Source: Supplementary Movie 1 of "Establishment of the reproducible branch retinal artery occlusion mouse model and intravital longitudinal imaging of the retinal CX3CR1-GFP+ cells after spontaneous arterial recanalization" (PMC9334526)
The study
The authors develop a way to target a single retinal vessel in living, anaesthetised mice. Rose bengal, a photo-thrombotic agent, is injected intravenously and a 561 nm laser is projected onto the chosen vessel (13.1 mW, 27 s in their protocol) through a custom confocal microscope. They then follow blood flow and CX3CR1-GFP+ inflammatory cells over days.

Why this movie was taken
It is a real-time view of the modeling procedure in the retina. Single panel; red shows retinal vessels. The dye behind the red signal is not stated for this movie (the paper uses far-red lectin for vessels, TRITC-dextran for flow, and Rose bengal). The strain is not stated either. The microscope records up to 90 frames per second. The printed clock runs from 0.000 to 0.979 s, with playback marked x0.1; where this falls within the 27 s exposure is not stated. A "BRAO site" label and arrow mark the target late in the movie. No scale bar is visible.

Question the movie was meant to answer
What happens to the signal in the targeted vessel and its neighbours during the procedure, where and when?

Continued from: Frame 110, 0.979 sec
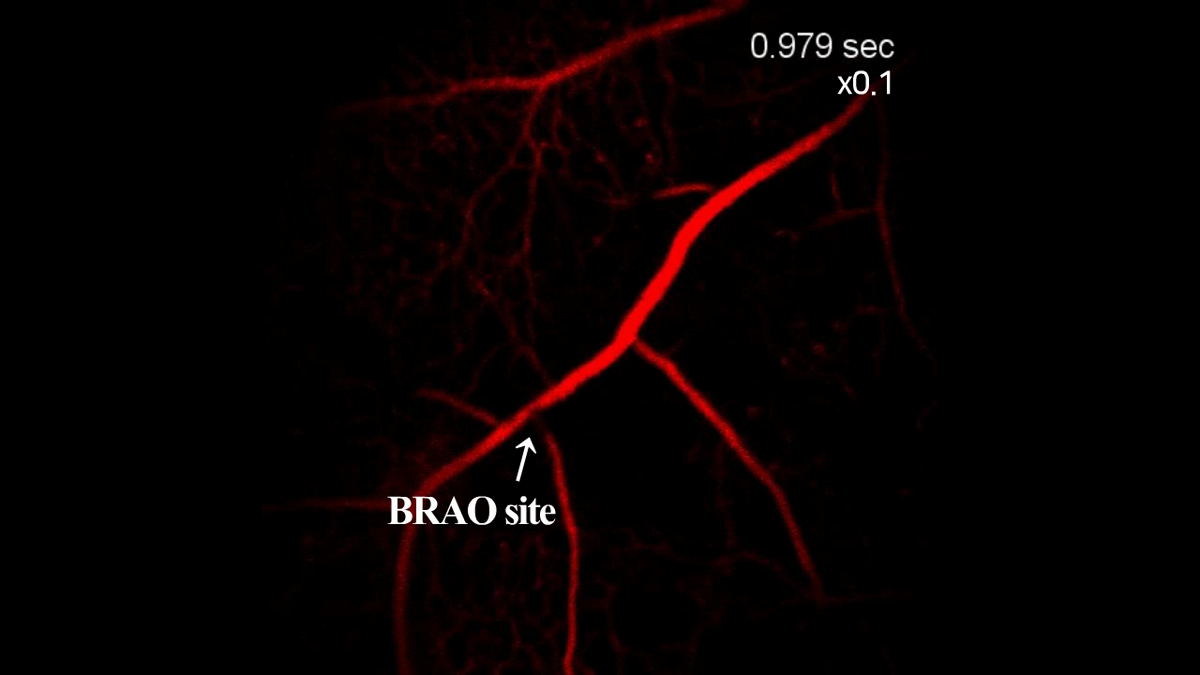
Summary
Retinal arteries are end arteries: each feeds a territory with little backup, so blocking one branch should starve the neurons it serves. In other photothrombosis work, excited Rose bengal injures endothelium and platelets then build a clot, usually over seconds to minutes.

Here the artery already has a faint loss of dye signal just past the short side branch at 0.000 s. It deepens at about 0.088 s, partly fades at 0.154 s and deepens again, without clearing or leaving that site. At 0.341–0.352 s it comes loose and runs down the trunk, reaching the origin of the long side branch by about 0.407 s. It then slows to a creep, removes about half the lumen's signal, and lodges at the BRAO junction by about 0.561 s, where it stays until 0.979 s.

The descending branch, whose mouth it covers, then fades along its whole visible length to about two thirds of its earlier signal. The upstream trunk, the distal trunk and the long side branch keep theirs. A platelet aggregate that detached and jammed at a narrowing fork explains this best. A steered beam is less likely: it would have to trace the vessel's curve, and bleached plasma should dim the distal trunk too.

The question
The movie shows where and when signal changes: a weak spot held upstream (0.000–0.341 s), a dark body moving along the trunk (0.352–0.561 s), then its halt at the BRAO junction with selective fading of the descending branch (0.561–0.979 s). The frames at 0.132, 0.484 and 0.979 s show this best.

The neighbouring large vessel and capillaries show only small, scattered changes, probably from movement through focus.

The movie does not identify the dark body. Without a platelet label, beam record or flow measurement, it cannot prove an aggregate or complete occlusion. The remaining dye in the branch allows a trickle of inflow.

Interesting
First, the body comes loose and lodges at two abrupt brightenings just beyond the fork, 0.21 s apart; a weaker one 0.21 s earlier accompanies the notch's partial fading. That spacing fits a heartbeat in an anaesthetised mouse (186–302 per minute, PMC6516827), so pulses may dislodge and drive the aggregate. Confidence is moderate, because focus shifts with the pulse as well. Recording an electrocardiogram alongside would test it.

Second, the body slows and darkens after the long side branch, where the trunk is narrower and carries less flow, then stops where both outlets are narrower still. It may fill more of the lumen and drag on the wall. Labelling platelets and logging beam position would distinguish this from a moving laser spot.

Third, the descending branch dims over 0.4 s, far slower than brisk flow would clear it. Dye-poor seepage, bleaching of stagnant plasma or partial emptying could each cause this. Tracking labelled red cells in both outlets before and after lodging would show whether flow has stopped.

